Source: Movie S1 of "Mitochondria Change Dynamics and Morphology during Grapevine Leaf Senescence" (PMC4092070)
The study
The authors made grapevine plants (Vitis vinifera, cultivar 'Moscato giallo') that stably express a GFP targeted to mitochondria (β-GFP), and used confocal microscopy to follow the shape, number, volume and movement of mitochondria in leaves at different stages, from mature green (M) through successive senescent stages (S1 to S3).

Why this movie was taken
It is the mature-leaf (stage M) recording, made to be compared with a senescent leaf filmed in the same way. The text says movement was analysed in epidermal leaf tissue. Green is β-GFP in mitochondria (excitation 488 nm, emission 515-530 nm). A red signal is also visible; the paper does not say what it is, though chlorophyll autofluorescence is likely. Single panel, no treatment. One frame every 1.6 s, 30 frames, about 48 s of real time; played at 7.5 frames/s (12x). No scale bar or clock is shown.

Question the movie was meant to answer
How do mitochondria in a mature leaf behave over tens of seconds: do they move, how fast, and do they all behave alike?

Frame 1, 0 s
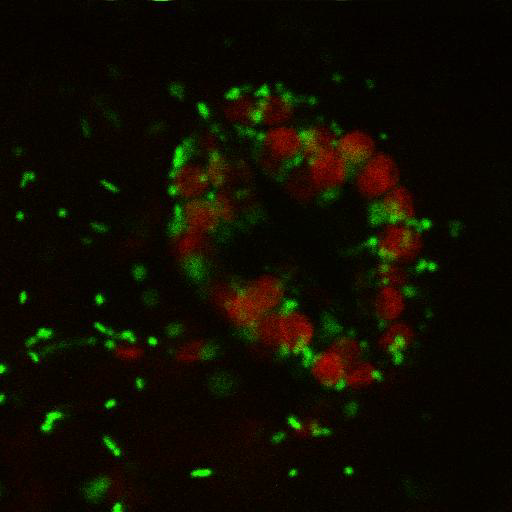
The system is the mitochondrial population of living, mature grapevine leaf cells, with β-GFP marking each organelle. In plant cells a large vacuole usually presses the cytoplasm into a thin layer under the wall, crossed by strands. Work in other plants shows mitochondria travelling there mainly along actin, driven by class XI myosins, with frequent pauses. This transport spreads ATP supply and brings mitochondria together to fuse or exchange contents. Near chloroplasts, they can also exchange photorespiratory metabolites. The recording asks which mitochondria travel, how fast, and whether location matters.

At the start, the mitochondria are mostly separate dots and short rods, as expected for a healthy leaf cell; the bent one could be a single organelle or two touching. They occupy two settings. Many crowd against large round bodies, probably chloroplasts, in a ring around a dark centre. This could be a mesophyll cell with a central vacuole or a guard-cell pair around its pore; one optical plane cannot decide. Beside it, mitochondria lie sparsely with few plastids, as in the thin cytoplasm of an epidermal pavement cell. Several line up near a faint streak, possibly along a cytoplasmic strand or an out-of-focus or moving mitochondrion. Blurred ones probably lie above or below focus. Motion cannot yet be judged, but the sparse mitochondria have more open cytoplasm to travel through.

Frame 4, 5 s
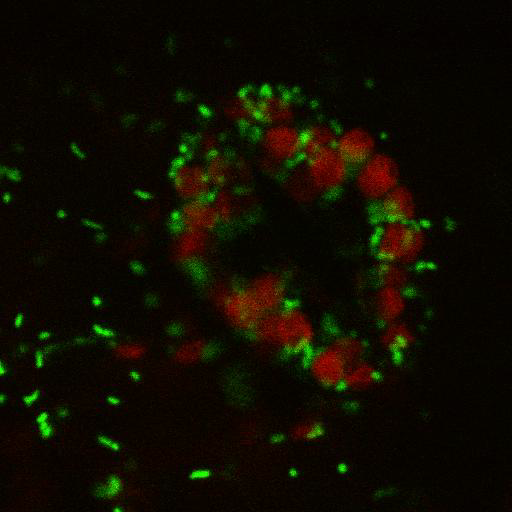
The mature cell is actively moving its mitochondria, but not all alike. In the sparse cytoplasm, one rod runs along its own long axis for nearly two body lengths, then slows; a small mitochondrion stays put for about 2 s, then darts off, while other rods barely shift. This stop-and-go along individual paths suggests myosin XI engaging and releasing actin; Brownian jitter would not carry them so far in one direction, and bulk flow would carry neighbours together. If the chloroplasts are about 5 µm wide, the fast rod averages roughly 1 µm/s.

Two mitochondria beside a small plastid meet end to end, then only one shorter rod remains. Fusion, overlap or departure from focus could explain this. Others come into or leave focus.

Around the ring, chloroplasts hold still and their mitochondria mostly shuffle locally, perhaps tethered or hemmed in.

The faint streak persists throughout, so a passing mitochondrion is unlikely. Because β-GFP marks mitochondria, a thin or slightly out-of-focus mitochondrial tubule fits better than a bare cytoplasmic strand.

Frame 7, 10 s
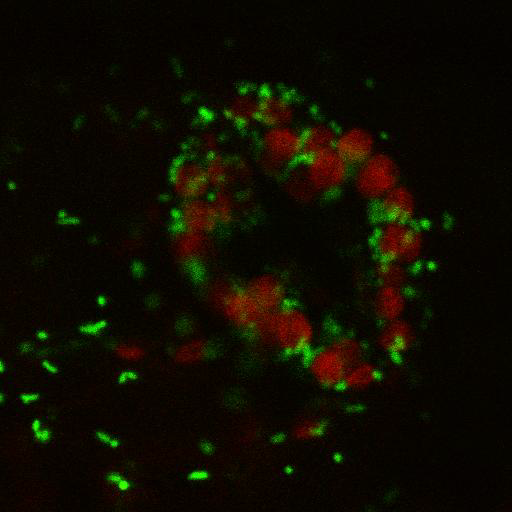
Transport is now bringing mitochondria into contact in the sparse cytoplasm, and one long run ends beside the ring. The rod that slowed at 5 s sets off again at about 1.3 µm/s, reaches the ring's edge by 6 s, then stops and dims, probably leaving focus; whether it lies in the same cell as the ring is unknown.

One small mitochondrion stays nearly still while its neighbour starts slowly, speeds up and reaches it, and by 10 s the two form a continuous arch. This could be the start of fusion or simple end-to-end contact; one matrix label at this resolution cannot tell. Another rod travels to a stationary dot at about 0.6 µm/s on the same assumed scale. Here the meetings come from a mover reaching a resting partner, which fits independent motor engagement.

The rod near the small plastid rounds up, then shows two lobes side by side, then lengthens. That favours the two earlier mitochondria having overlapped without fusing, though one mitochondrion could have folded and reopened.

Several neighbours barely travel, and one rod pivots almost in place. Ring chloroplasts hold position while their mitochondria shuffle locally.

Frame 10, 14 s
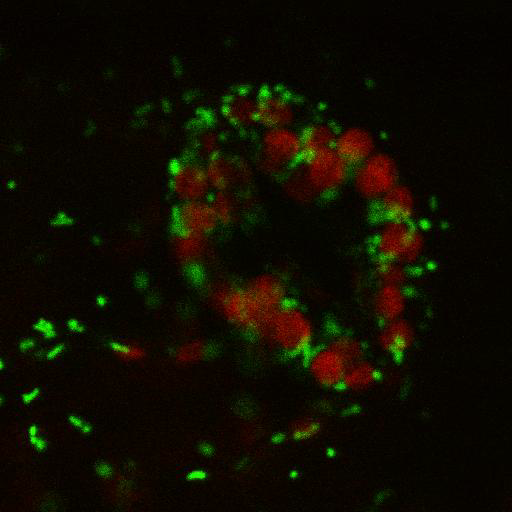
The mitochondria are now separating and regrouping in the sparse cytoplasm, so many of their contacts are brief. A lumpy rod-like group moves away from the small plastid, leaving one mitochondrion behind by 11 s and another by 13 s, as it reaches a resting dot and becomes a larger cluster. It averages just over 1 µm/s on the assumed scale, then slows. The two left behind meet by 14 s. Such quick exchange suggests touching, separate organelles, although fission could also release a piece.

The arch behaves differently: it folds, straightens and reaches the small plastid's tip as one unit, which fits fusion or firm attachment. Another rod swings into line with the faint streak and parks, while the streak itself fades almost to background by 14 s. The streak was therefore probably a thin or out-of-focus mitochondrion that left the plane, and what holds the rod there is unknown. A two-lobed rod advances along its own axis, fastest at the end, while nearby mitochondria stay still, again arguing against bulk flow.

Ring chloroplasts remain fixed, with only local mitochondrial rearrangement around them.

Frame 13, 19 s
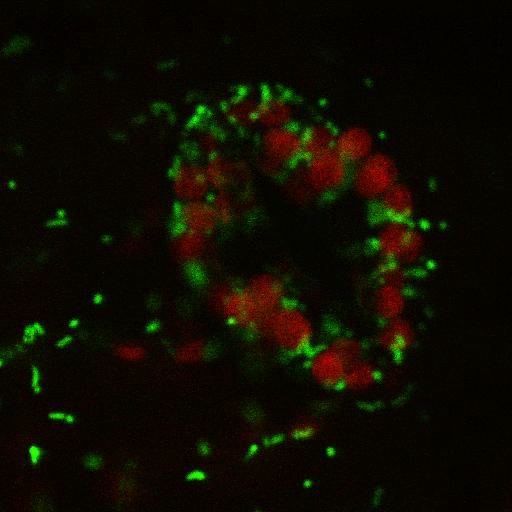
The mature cell keeps its mitochondria changing partners: one of the meetings seen at 14 s has already come undone. The pair left behind by the lumpy group draws out into a long rod by 16 s; one part then travels into the nearby cluster while a dot stays behind. This favours touching, separate organelles, though brief fusion followed by fission would look similar.

The former arch backs off the small plastid as one piece and fades out of focus, so its visit lasted only seconds; whether they exchanged metabolites is unknown. Another mitochondrion, probably the blurred one above the two plastids, travels toward them at over 1 µm/s on the assumed scale and sharpens as it enters the focal plane. Transport therefore also runs in depth, so some disappearances are departures, not fusions.

The rod that had parked by 14 s creeps on for less than 2 µm and stops again, so its parking was only a pause. Ring chloroplasts remain fixed, with mitochondria mostly shuffling locally.

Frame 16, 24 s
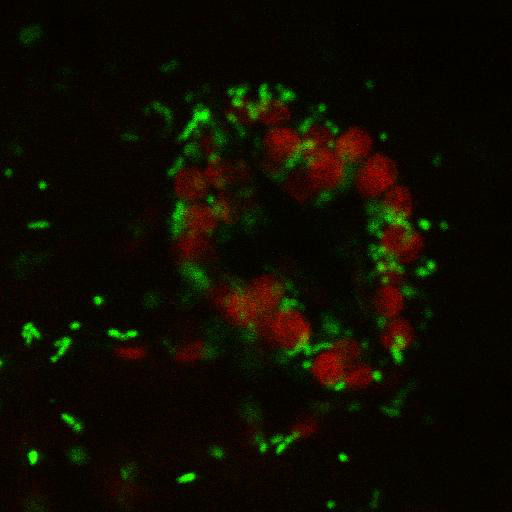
Individual mitochondria switch from rest to fast transport within a single frame, which fits motor engagement better than steady streaming. A rod in the sparse cytoplasm barely moves until 21 s, then swings round and runs along its new long axis at about 1.5 µm/s on the assumed scale. By 24 s it reaches the short rod that had crept and stopped, which had hardly moved since; the forked outline could be contact, overlap or early fusion.

The mitochondrion arriving from above the plastids passes the small plastid, fastest between 21 and 22 s. A fainter neighbour comes into focus ahead of it, and by 24 s a bent rod lies there, probably the two joined end to end.

Contacts also break: a dot and rod that were touching leave in different directions, and a rod slides off another plastid toward its neighbours. Several mitochondria stay parked throughout, and the ring chloroplasts still hold position. Activity is therefore uneven even within the sparse cytoplasm.

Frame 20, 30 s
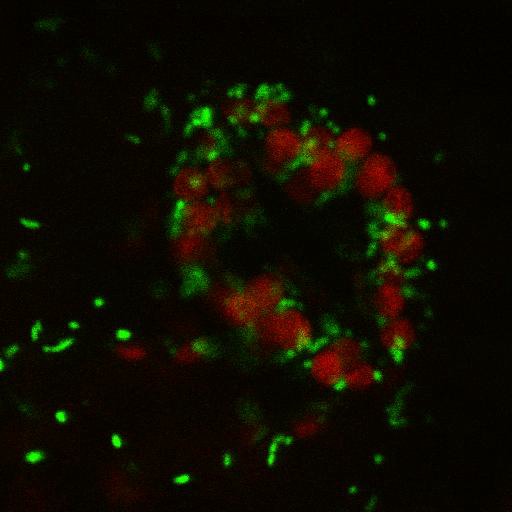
The mature cell keeps both breaking and making mitochondrial contacts. The bent rod beside the small plastid separates within one frame, so its parts were probably touching rather than stably fused. At first the longer piece is farther from the ring; by 27 s it is the nearer one, suggesting a middle mitochondrion changed partners. The leftover dot is gone by 29 s, when a dimmer dot lies beside a resting one and then fades. If that is the same organelle it covered the gap at about 3.4 µm/s, so a different mitochondrion briefly in focus is equally possible. The other piece stays by the plastid and rounds up. At the neighbouring small plastid, a blurred mitochondrion brightens from 27 s as it nears focus.

The two branched groups diverge. One resolves into two rods that leave in opposite directions; the other straightens into a smooth curved rod by 30 s, fitting fusion or close end-to-end alignment.

A blurred mitochondrion approaches a parked one at about 0.9 µm/s on the assumed scale, sharpening as they join outlines. Another rod pinches into two lobes, but only one dot remains, so tilting or departure from focus is as likely as fission.

Ring chloroplasts stay fixed while mitochondria regroup locally at their edge.

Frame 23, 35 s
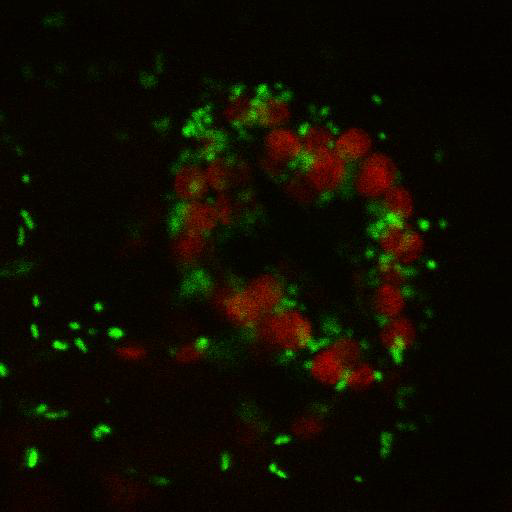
Separations now dominate in the sparse cytoplasm. One two-lobed mitochondrion is drawn out at 32 s with a narrow waist, then its far lobe leaves at about 1.2 µm/s on the assumed scale and slows, while the other barely moves. This could be fission, with transport pulling the halves apart, or touching organelles parting.

The smooth curved rod shortens, then becomes two rods by 35 s. Together they roughly match its original length, so sliding overlap followed by separation now looks likelier than the stable fusion I allowed at 30 s. Nearer the ring, an arched group also breaks into two diverging rods.

Elsewhere, one mitochondrion turns from oblong through round to oblong at a new angle, so it probably pivoted through an end-on view; another folds into a bean. A faint dot passes the small plastids at perhaps 2–3 µm/s, if it is the same organelle throughout.

Ring chloroplasts stay fixed, although one mitochondrial clump at their edge loosens into separate dots.

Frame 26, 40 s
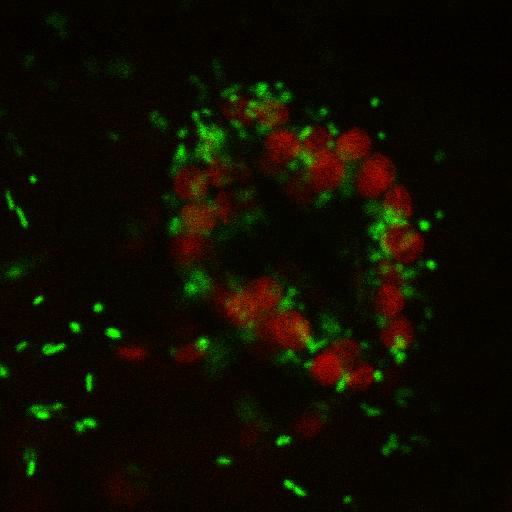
The mature cell still transports a few mitochondria quickly while close neighbours rest. A rod at the edge of the sparse group slides past a nearly parked one, side by side at 37-38 s and almost end to end by 40 s, at about 1.1 µm/s on the assumed scale. Neither visibly merges, so even close passage need not mean fusion. Near the small plastids, a short rod leaves its cluster along its own axis at a similar speed, while its neighbours mostly stay. The oblong beside it lengthens, through tilting, a partner sliding out or joining.

A brief scan distortion at 37 s also flattens the small plastids, so the thin or stretched mitochondria there are not evidence of tubulation.

Farther off, a folded mitochondrion bends into an arch, then straightens as it travels, its lobes still connected; another pivots nearly 90° in place.

At the outer edge of the sparse group, a long faint blur contracts into a compact, brighter one. This is probably one or more mitochondria tilting or rising toward the focal plane, so depth still hides part of the population. Ring chloroplasts stay fixed, with mitochondrial clumps reshaping locally.

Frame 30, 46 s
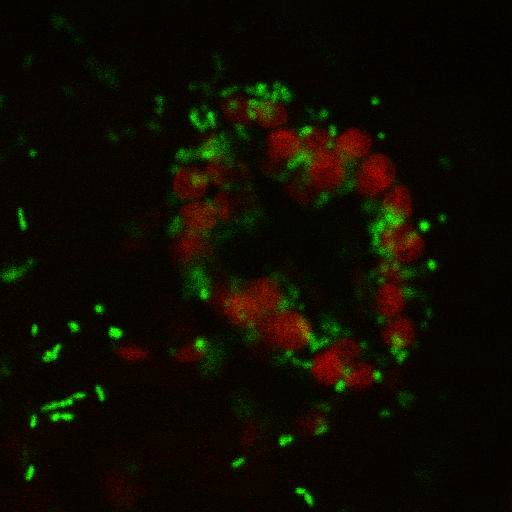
The mature cell keeps sorting its mitochondria into brief groups, and one group is drawn out into a long line. The clump in the sparse cytoplasm, partly blurred at 40 s, becomes a thin beaded line about 6 µm long on the assumed scale by 45 s; a dot at its end then detaches. The beads favour mitochondria strung along a common track, though a stretched tubule is possible. A two-lobed mitochondrion slides alongside at about 0.8 µm/s, then parks without joining.

Stop-and-go persists: a rod below the ring rests, jumps about 2 µm between 42 and 43 s while pivoting, then stops. A fainter mitochondrion apparently travels at nearly 2 µm/s to a dim plastid and remains there, perhaps captured. Of the two rods lined up at 40 s, the mover travels on at about 2 µm/s and leaves the imaged field by 43 s, while its partner stays; this loss is transport, not fusion.

The blur at the outer edge lengthens again, with a dot sharpening at its tip, as expected for mitochondria near the edge of focus. Ring chloroplasts stay fixed, while a mitochondrial clump at their edge opens into a U-shaped group.

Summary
Mature leaf cells keep their mitochondria as separate dots and short rods, and move only some of them at any moment. In the sparse, probably epidermal cytoplasm, individual mitochondria rest, dart along their own paths and stop again (from the first seconds; abrupt start at 21-24 s). Neighbours and small plastids stay put, so bulk flow explains this poorly. Transport by myosin XI on actin fits: in tobacco-relative leaf epidermis, recruiting extra myosin to mitochondria increases their linear motion [PMC13680970]. It was not tested here, and hitchhiking on other organelles remains possible.

This traffic brings mitochondria into contact: an arch forms by 10 s, and groups exchange members at 11-19 s. Many contacts come apart, including a smooth curved rod that becomes two rods by 35 s. By 45 s, several mitochondria or one stretched tubule form a beaded line. Movement through depth also makes mitochondria appear and vanish, so neither fusion nor fission is proven.

Around the ring, chloroplasts hold position throughout while crowded mitochondria mostly regroup locally, perhaps tethered or hemmed in.

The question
Partly answered. Mature-leaf mitochondria clearly move and clearly do not behave alike. Fast runs recur throughout, for example at 0-6, 10-13, 21-24 and 37-43 s, while one mitochondrion in the sparse cytoplasm stays almost in place from 0 to 46 s. Those at the ring mainly shuffle.

Speed is less certain. Runs reach roughly 0.6-1.6 µm/s, occasionally about 2, but only if chloroplasts are about 5 µm wide. Two apparent runs of 2-3.4 µm/s, both by dim dots near the small plastids, depend on uncertain tracking. Pauses between frames and movement in depth make the securely tracked speeds minimum estimates. Cell type at the ring is unresolved, and this recording alone cannot show what senescence changes.

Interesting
1. Some mitochondria stay parked away from any visible chloroplast as others pass (0-46 s). They may be anchored to ER, plasma membrane or actin. Parking is clear; anchoring is a guess. Co-label ER and actin, then see whether latrunculin stops the movers and whether parked ones begin to drift.

2. Mitochondria meet often but usually part within seconds (11-19, 24-35 s). Contacts may be brief exchanges or simple collisions. I am fairly sure many are short-lived, but unsure whether contents mix. Photoconvert a matrix protein in one mitochondrion and look for transfer to its partner, with faster imaging in depth.

3. Plastid visits differ in length. The arch leaves one small plastid within seconds, whereas a mitochondrion that comes into focus from 27 s at the end of the other stays there in every later frame, to 46 s. Another rests close to the first plastid from 29 to 46 s. Capture supporting metabolite exchange is possible, but some mitochondria park just as long away from plastids. Track dwell times in three dimensions, in light and dark, against random encounters.

